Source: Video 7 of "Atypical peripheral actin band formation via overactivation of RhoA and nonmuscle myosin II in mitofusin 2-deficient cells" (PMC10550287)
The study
The authors use cultured mouse embryonic fibroblasts (MEFs), wild-type or lacking the mitochondrial outer-membrane protein mitofusin 2 (Mfn2-null), to ask how this protein affects the actin cytoskeleton, cell spreading and migration.

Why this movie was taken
It belongs to a small-molecule inhibitor test of cytoskeletal regulators. Trypsinised cells were replated on fibrinogen-coated µ-slides and filmed by phase contrast (20x), without fluorescence. Six panels. Top, left to right: wild-type + DMSO (solvent control); Mfn2-null + DMSO; Mfn2-null + RhoA inhibitor I ("Rho I", 0.1 µg/ml). Bottom: Mfn2-null + ML-7 (myosin light chain kinase inhibitor, 2 µM); + Y27632 (Rho kinase inhibitor, 5 µM); + Blebbistatin (myosin inhibitor, 4 µM). Coloured lines are tracks of individual cells, used to measure velocity; the colours carry no stated meaning. One image every 10 min; the printed clock (h:min) runs from 00:00 to 14:40. Scale bar 50 µm.

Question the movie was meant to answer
How do the cells' shape, spreading and movement compare between the six conditions over time?

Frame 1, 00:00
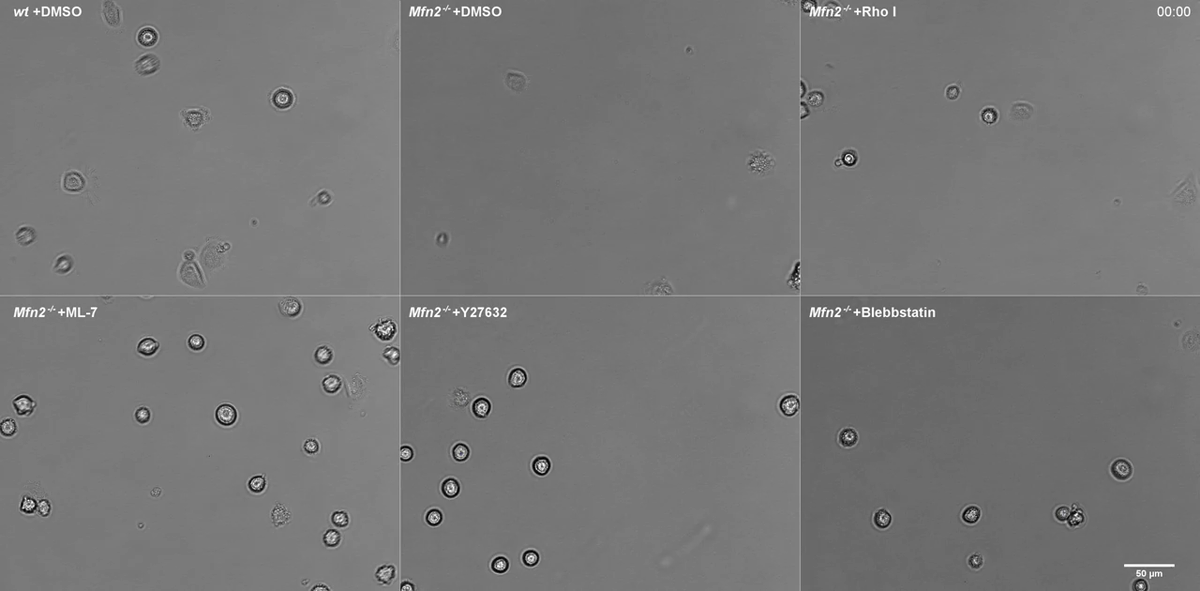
These fibroblasts have just been stripped of their adhesions by trypsin and must rebuild them on fibrinogen. Normally, integrins bind the matrix, Rac- and Arp2/3-driven actin polymerisation pushes the membrane outward, and RhoA, acting through Rho kinase and myosin light chain kinase, activates myosin II to tension the cortex, mature adhesions and pull up the rear. Spreading and migration depend on the balance between that protrusion and contraction. Mitofusin 2, known for tethering mitochondria to each other and to the ER, could affect this balance, perhaps through calcium, which activates myosin light chain kinase. The inhibitors test whether lowering contractility at different levels of the pathway changes how Mfn2-null cells behave.

At the start, most cells are still rounded by cortical tension with little adhesion: thick, refractile spheres with sharp dark rims, especially under ML-7, Y27632 and blebbistatin. Several wild-type cells have already begun to flatten, becoming low-contrast with thin margins, and a few null cells, including some in DMSO and Rho I, have too. Some ML-7 cells have a rough, knobbly surface, which could be blebbing or damage. Seeding density differs, and time since plating may too, so this head start is not yet a genotype or drug effect. No tracks are drawn yet.

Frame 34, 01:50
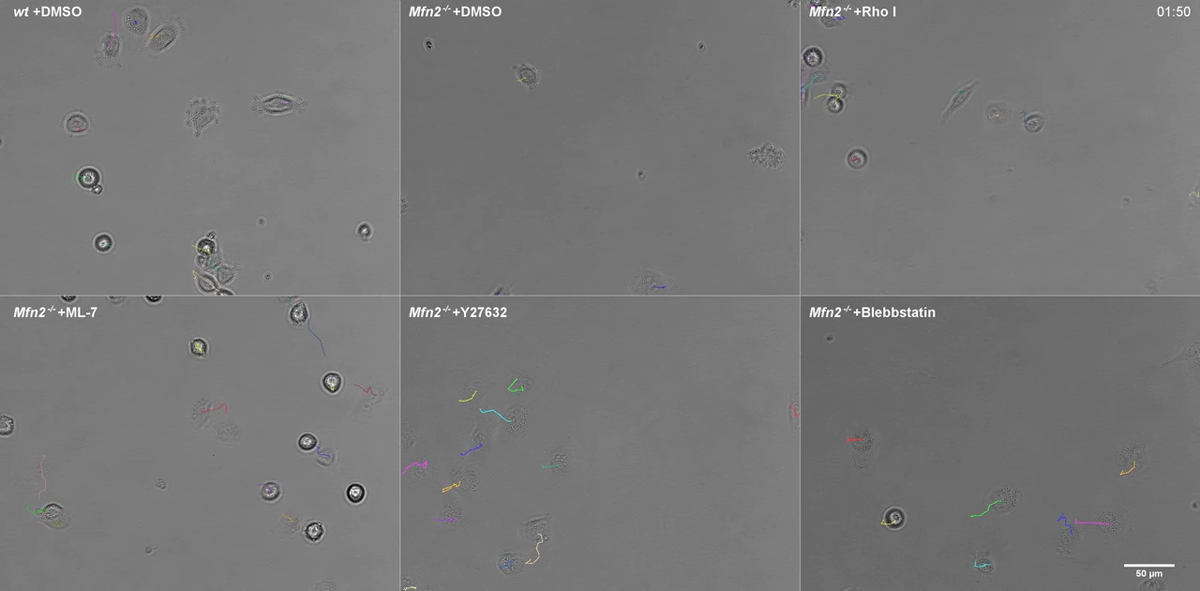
Blocking Rho kinase or myosin II lets Mfn2-null cells spread fast. Under Y27632, most spheres are already losing refractility by 00:20 and nearly all are now very thin and broad. Blebbistatin cells follow over the next hour, except for one that only partly flattens by 01:20 and is a sphere again by 01:40. Lower cortical tension probably lets actin-driven protrusion flatten the cell with less resistance; in other fibroblasts, Y27632 also sets off membrane protrusion within minutes (PMC4766498). ML-7 gives a mixed response: some cells are flat, but many remain spheres, perhaps because Rho kinase can sustain myosin activity without MLCK.

In Rho I, one cell has become a spindle and another, spread at 01:10, rounds and is a doublet by 01:50, probably dividing, while several stay round; if this inhibitor is a C3-type toxin, it may still be entering cells. The few null cells in DMSO change little, one keeping a ragged margin. Wild-type cells do elongate, but at least one spindle rounds up again by 01:50, by retraction or mitotic rounding.

Tracks are not all migration: the longest ML-7 track formed by 00:30 with a round cell, suggesting drift before firm adhesion.

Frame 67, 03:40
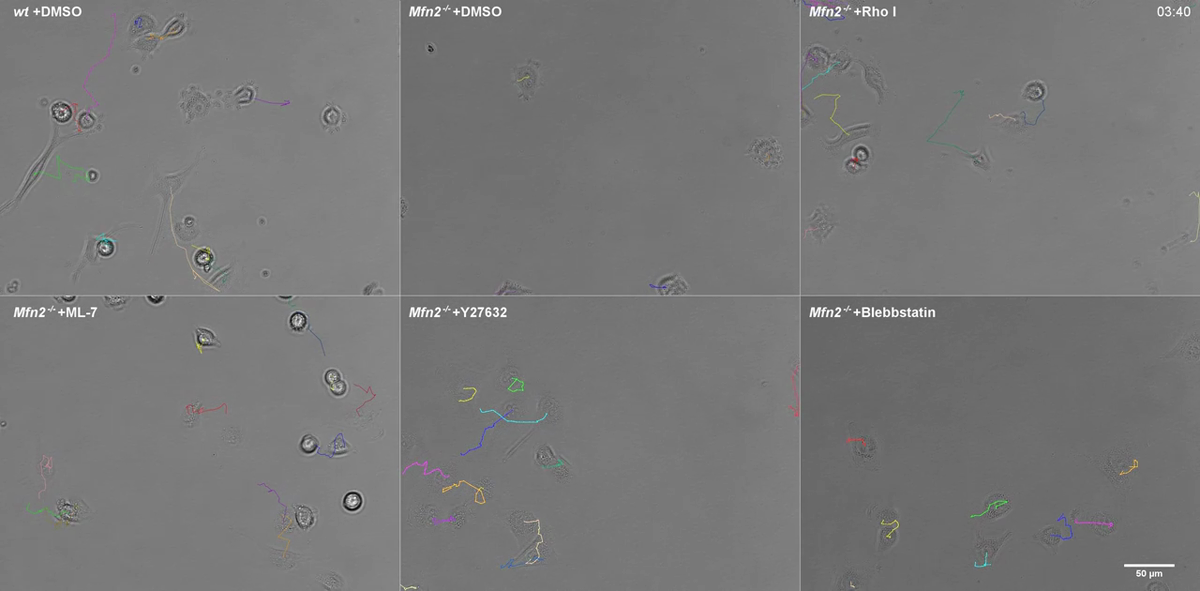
Wild-type cells now polarise and migrate. One leaves the lower cluster with a broad front and a long trailing tail, covering several tens of micrometres between 02:20 and 03:40, which fits protrusion coupled to rear retraction. Null cells in DMSO stay almost in place with ragged margins.

Much of the rounding is mitotic. The wild-type spindle that rounded earlier is a doublet at 02:00, and a second becomes a bright sphere by 02:50 and splits by 03:10 into two daughters that separate and regain contact with the substrate. Paired spheres in Rho I and ML-7 also suggest division, and a Y27632 sphere at 03:00 is a doublet at 03:10 and thin at 03:20. The last round blebbistatin cell was mitotic too: it became a doublet at 02:00 and had flattened by 02:20 into two thin cells that stay side by side, so cleavage went through despite the myosin inhibitor.

In Rho I, more cells elongate and the early spindle has moved, yet one pair stays round for an hour. Y27632 cells remain thin and some travel; blebbistatin cells are equally flat but mostly stay local, so spreading alone does not ensure migration. Several ML-7 cells remain spherical.

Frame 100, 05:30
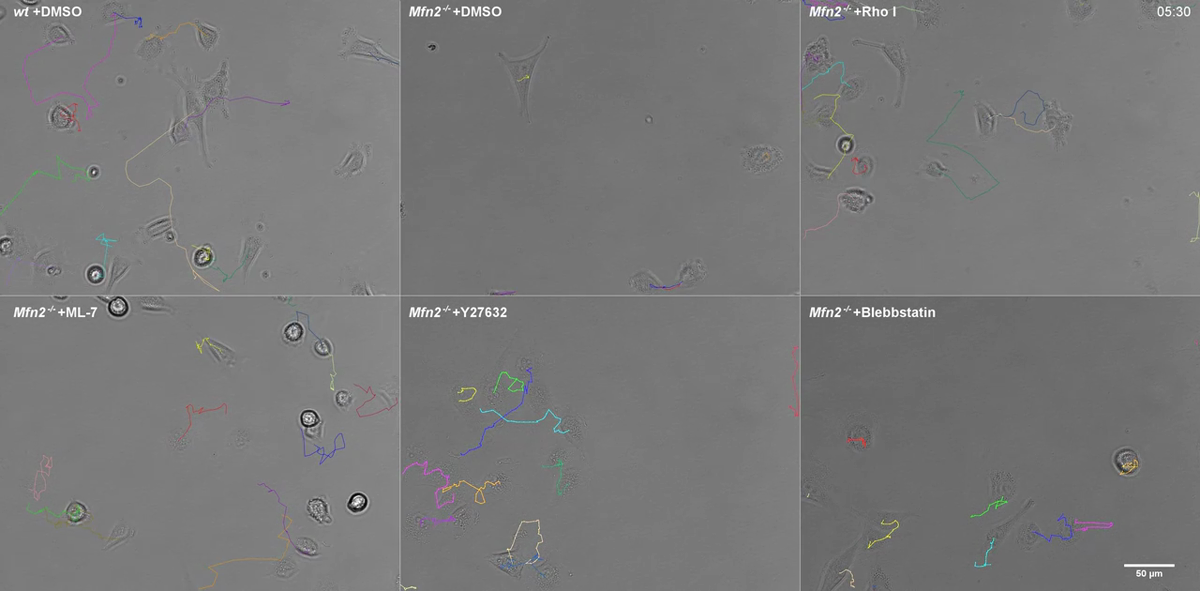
Division runs through most conditions, and myosin-pathway inhibition has not stopped it. Under Y27632, the daughters of a cell that was a doublet at 03:30 lie about 40 µm apart by 04:20, so cells can separate fully with Rho kinase inhibited, perhaps through residual kinase activity or citron kinase. A flat neighbour thickens into a spindle by 04:30, forms a doublet at 04:50 and is thin again by 05:00; a second doublet follows the same course. A null cell in DMSO also rounds at 04:10, is a doublet at 04:30 and has reattached as two cells by 05:30. In ML-7, by contrast, the two daughters of the 03:20 division move apart but are still compact and round two hours later. In blebbistatin, a cell with a long tail at 05:10 is a sphere by 05:20, probably entering mitosis, so this dose seems to leave some cortical contractility.

Another null DMSO cell now pulls into a pointed, branched shape yet barely moves, so it can polarise without migrating. Wild-type and some Rho I cells extend long tracks. Blebbistatin cells grow elongated, possibly from weak rear retraction. Several ML-7 cells remain spherical.

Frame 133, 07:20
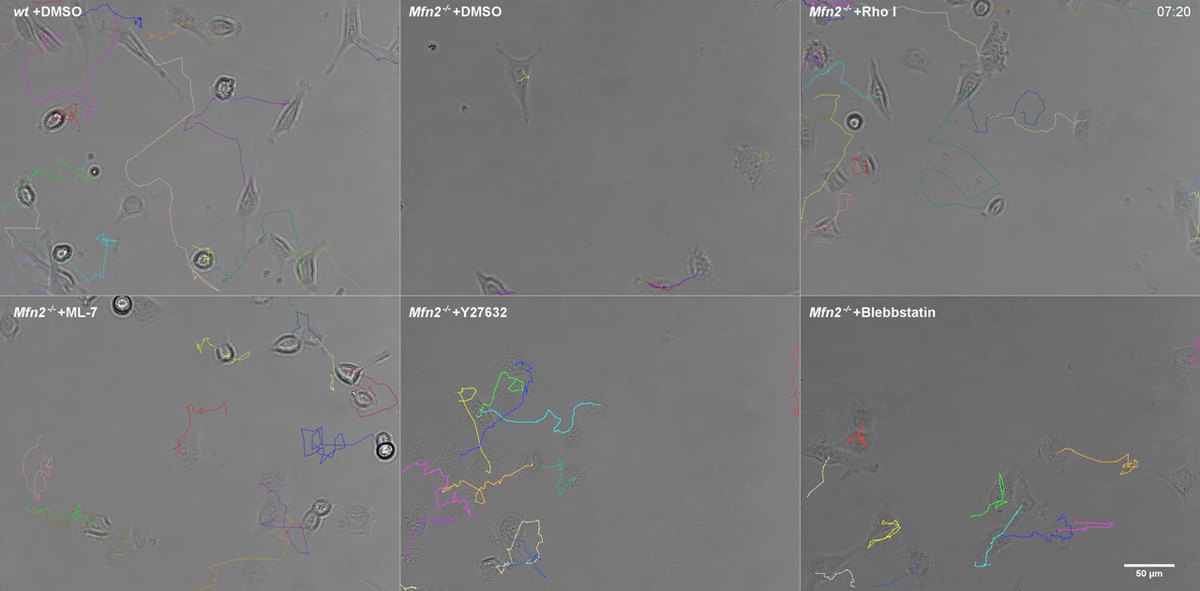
Blebbistatin at this dose leaves enough myosin activity for repeated cytokinesis. The cell that rounded at 05:20 is a doublet at 05:40, and by 06:20 it is two elongated, well-separated daughters. One then travels tens of micrometres, so these cells can move as well as spread. A second cell rounds at 06:40, cleaves by 07:00 and is flat at 07:20. A Y27632 cell follows the same timetable, and several thin Y27632 neighbours lengthen their tracks.

Some ML-7 cells respread more slowly: a doublet seen at 06:40 is only starting to flatten at 07:20. One persistent sphere beside it spreads between 06:40 and 07:00, so it was viable and spreading late. Another sphere shifts about 70 µm while round, perhaps carried by its partner or weakly attached.

Many wild-type cells are now long, tailed spindles that keep migrating, though others stay compact or round, and some Rho I cells resemble the spindles. In null DMSO, the pointed cell narrows but stays put, consistent with polarity without effective translocation, though few cells are in view.

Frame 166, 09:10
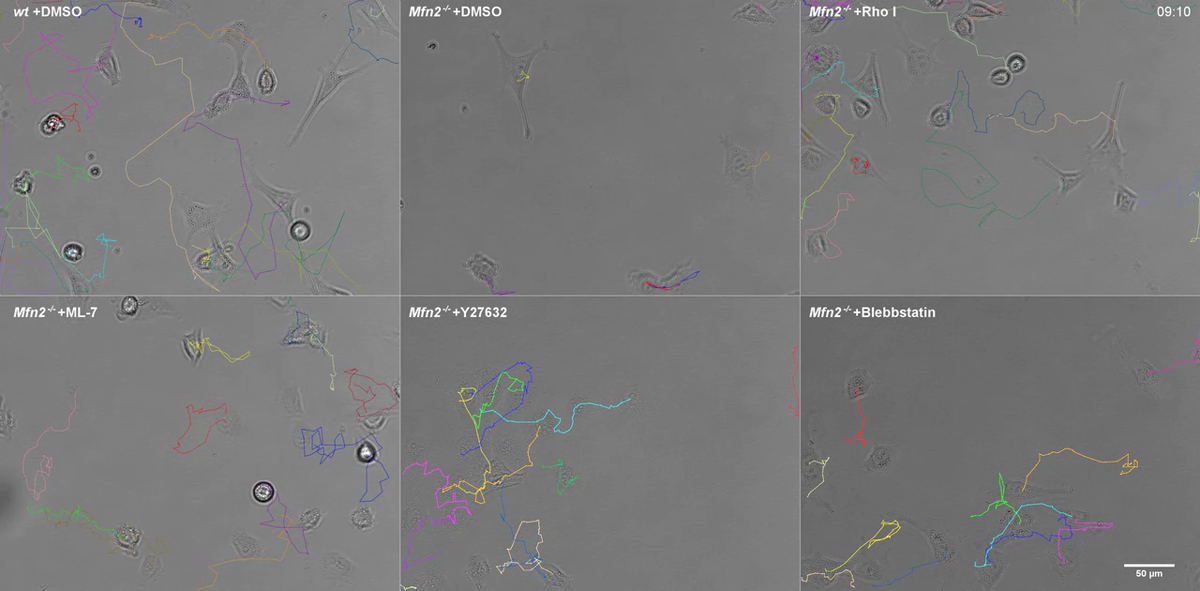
MLCK inhibition by ML-7 leaves mitotic cleavage intact, and some of the ML-7 spheres are mitotic rather than failing to spread. One spindle is a sphere by 07:40 and a doublet by 08:00, and its products are flattening by 08:50. A neighbour is a doublet by 07:50 and already thin at 08:10, so respreading under ML-7 is variable, not uniformly slow. Another cell, spread at 08:30, contracts to a sphere by 09:00, probably entering mitosis, so ML-7 cells can still generate cortical tension, perhaps through Rho kinase. In insect spermatocytes ML-7 made furrows regress only at about 75–80 µM, with little effect at lower doses (PMC1888687), so cleavage at 2 µM is not surprising. Yet at least one long-lived ML-7 sphere still fails to spread.

Wild-type cells divide too, with uneven respreading. One sphere cleaves by 07:50 and its daughters are spreading within the hour; another rounds at 07:50 and cleaves by 08:20, but its daughters stay compact and knobbly at 09:10. A third wild-type cell remains round without cleaving.

The pointed null DMSO cell lengthens its processes while its body stays put: protrusion without translocation, perhaps because its ends remain anchored. Under blebbistatin, several null cells extend their tracks, one by about 70 µm, so reduced myosin activity still permits travel. In Rho I, a rounded cell becomes a doublet by 09:10.

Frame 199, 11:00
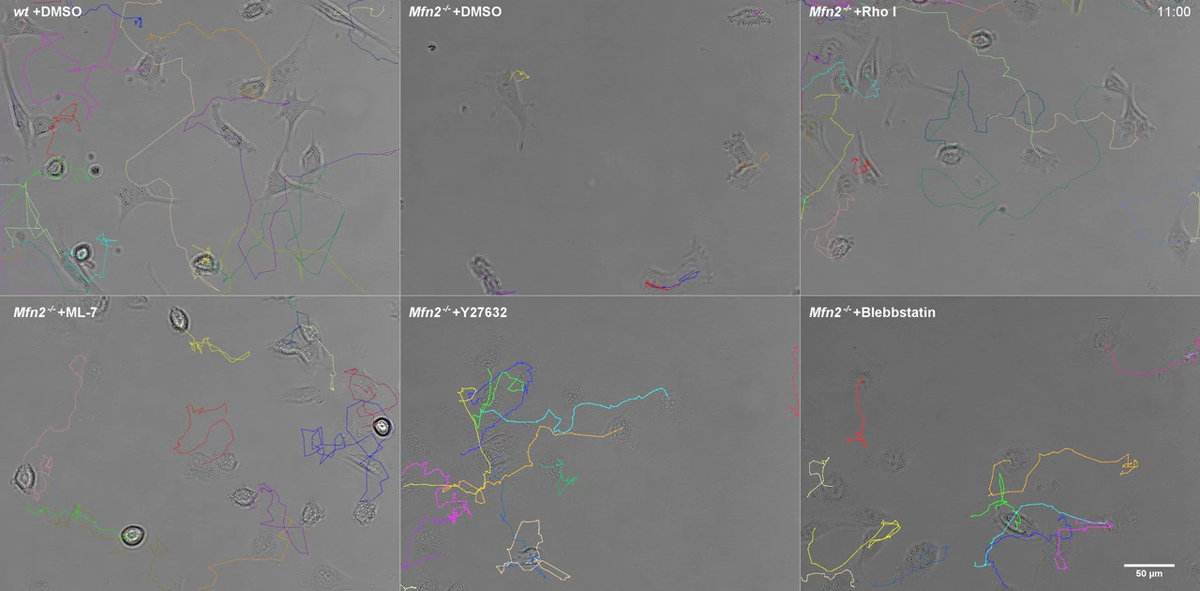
Mfn2-null cells without inhibitor readily generate the cortical tension of mitosis, so their poor translocation is unlikely to reflect a general failure of contraction. Two ragged DMSO cells are spheres by 10:20, doublets by 10:40 and reattaching by 11:00. The pointed cell shortens its upper process and shifts only slightly.

A wild-type cell shows the full migration cycle instead: its body advances about 60 µm while a trailing tail stretches, and the tail is largely withdrawn between 10:40 and 11:00, probably by actomyosin contraction and rear adhesion release. Another wild-type spindle, with a round cell riding on it, stretches beyond 120 µm by 10:00, then pulls in its tail and moves off by 10:20 while its passenger spreads. The compact wild-type daughters from 08:20 appear to flatten only at 10:20, so they were viable but slow to re-adhere; the cell that never cleaved stays round with changing bulges, suggesting blebbing.

Under Y27632, a cell thickens by 10:10, is a doublet at 10:30 and thin again by 10:40, and one cell travels roughly 80 µm. The ML-7 sphere cleaves by 09:20 and its daughters soon spread; two other ML-7 cells newly round, perhaps for mitosis, while one sphere persists. The Rho I doublet respreads, and many neighbours are elongated.

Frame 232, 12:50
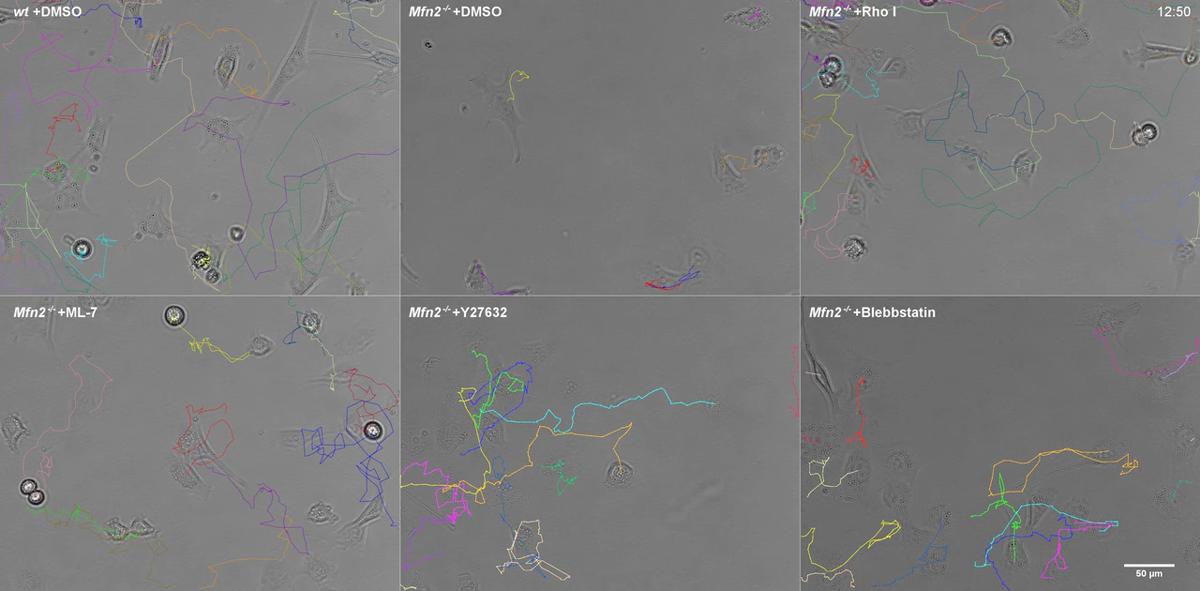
Not every rounded cell is dividing: one wild-type cell probably dies. It stays compact until 12:20, then by 12:30 has become a dense, lumpy body beside smaller spheres, which fits apoptotic fragmentation. A nearby sphere, round since at least 07:00, keeps changing bulges without cleaving, far too long for an ordinary mitosis. Another wild-type cell slowly flattens, and others keep migrating as long spindles.

Division continues in null cells under contractility inhibitors. In blebbistatin, a cell rounds by 11:10, cleaves by 11:30 and is flat by 11:50. A neighbour that rounds at the same time becomes jagged and distorted at 11:20 before two flat bodies appear at 11:40, as if reduced myosin activity leaves the dividing cortex poorly controlled. In Rho I, two spheres become doublets by 12:50. In ML-7, one of the two newly rounded cells cleaves by 11:20 and another, rounded at 12:30, is a doublet by 12:50. The second cell I suspected of mitosis instead elongates, then re-rounds at 11:30 and has not cleaved, suggesting unstable adhesion or a delayed mitosis.

Y27632 cells still travel, one about 45 µm while another turns sharply. In null DMSO, sister cells spread apart, then one travels about 40 µm in an hour round to the other side of its sister, and the pointed cell creeps about 20 µm, so untreated null cells can translocate, though slowly or locally.

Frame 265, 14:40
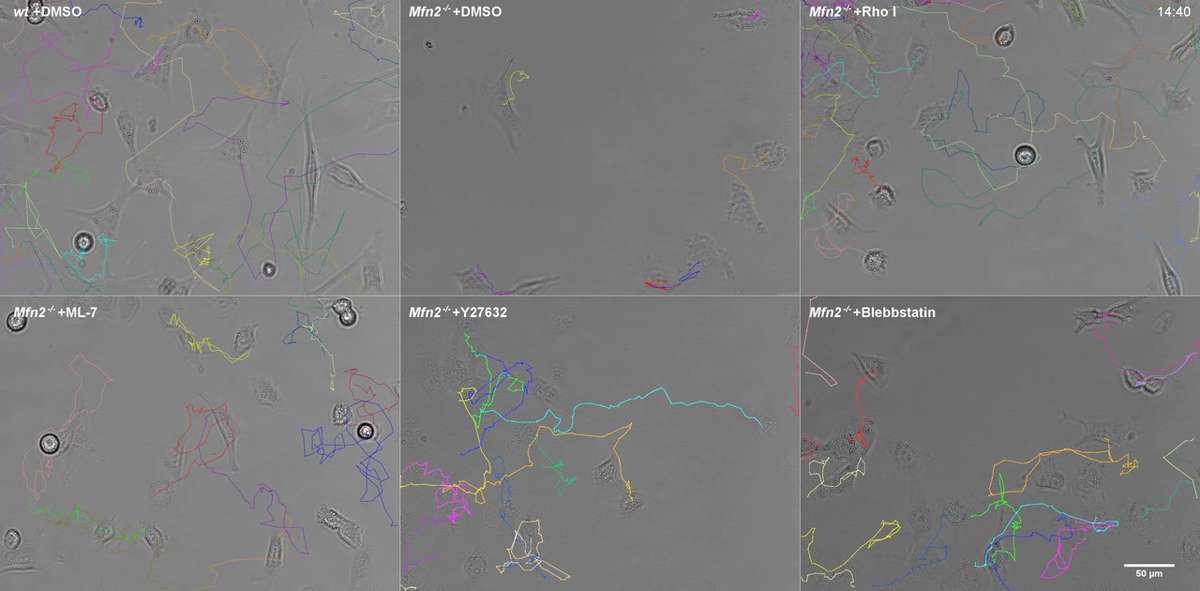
The wild-type cell I thought was dying now loses its substrate hold: the lumpy body blurs from 13:40 and is gone from its site by 14:40, supporting death and detachment. Its long-lived round neighbour still neither cleaves nor spreads. Other wild-type cells keep polarising, and one spindle stretches to over 100 µm, showing strong anchorage at both ends.

Under Y27632, two thin cells round by 13:20, are doublets by 13:40 and are flat again by 14:00, so with Rho kinase inhibited null cells still build mitotic tension and then quickly lose it. In ML-7, the cell that re-rounded at 11:30 finally cleaves at 13:40, and its daughters are flat by 14:10, so a sphere lasting two hours can still be a viable cell that divides late. Blebbistatin and Rho I cells also cleave and respread, but persistent spheres remain in ML-7 and Rho I.

In null DMSO, one sister moves about 40 µm away while the pointed cell stays anchored: translocation is reduced, not absent. Overall, inhibition at several levels accompanies longer null-cell tracks. The drawn tracks are roughly two to three times longer per cell with Y27632 and blebbistatin than in null DMSO, and some Rho I cells loop over long distances, which suggests that excess or poorly regulated contractility limits their motility. Only about six DMSO cells are tracked, so this needs measured velocities.

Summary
Freshly replated fibroblasts must rebuild integrin adhesions, push out membrane by actin polymerisation and use myosin II tension to move the body and retract the rear. At 00:00 most cells are still round. Under Y27632, Mfn2-null cells are nearly all thin by 01:50, with blebbistatin cells close behind; lower cortical tension probably eases spreading. ML-7 and Rho I cells respond unevenly, and some spheres persist.

From about 02:20, wild-type cells polarise into tailed spindles and migrate; one stretches its tail and largely withdraws it between 10:40 and 11:00. Null cells in DMSO stay ragged or pointed and mostly local, although two sisters each move about 40 µm after dividing. Null-cell tracks lengthen with inhibitors.

Cells round, cleave and respread in every condition, so tracks mix migration with division. Daughters separate even under Y27632 (about 40 µm apart by 04:20) and blebbistatin (06:20), so the drugs leave enough contractility for cleavage. At least one wild-type cell probably dies, becoming lumpy at 12:30 and leaving its site by 14:40.

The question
Partly answered. Many wild-type cells become elongated and motile, whereas untreated null cells spread with ragged margins and move little (03:40, 07:20, 14:40); null cells in the study's untreated movie (Video 1) likewise leave short tracks beside wild-type ones. Y27632 gives the fastest spreading and thin, mobile cells, but not wild-type spindles (00:00–01:50, 14:40). Blebbistatin also spreads cells quickly, with more local early movement and longer tracks later. Rho I yields mixed shapes, some spindle-like, and some long tracks. ML-7 gives the least uniform spreading, and drift of round cells inflates some of its tracks (00:30, 07:20). This fits excess or misregulated contractility in null cells, but only about six DMSO cells are tracked, starting states and densities differ, and no drug-treated wild-type cells are shown. Measured velocities are needed.

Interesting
First, the pointed null DMSO cell polarises from 05:30 but its track stays within roughly 40 µm. Slow adhesion turnover could uncouple polarity from translocation. Confidence is low, since this is one cell; paxillin turnover by FRAP and traction microscopy, with Mfn2 re-expression, would test it.

Second, the time from cleavage to respreading varies widely. Y27632 doublets are flat in 10–20 min (10:30–10:40, 13:40–14:00), but untreated null doublets reattach in about 20 min too (10:40–11:00). ML-7 daughters take from 20 min (07:50–08:10) to over three hours (from 03:20), and one wild-type pair takes two (08:20–10:20). Re-adhesion, rather than loss of mitotic tension alone, may set the delay. Observation moderately sure, cause uncertain; time many divisions with phospho-myosin and adhesion markers.

Third, ML-7 leaves long-lived spheres that Y27632 does not, yet some spread late or divide after two hours round (11:30–13:40), so not all are dying. Rho kinase may sustain tension without MLCK, or ML-7 may be toxic or off-target. Confidence is moderate for the difference, low for the cause; MLCK knockdown, combined ML-7 and Y27632, and viability dyes could separate these.

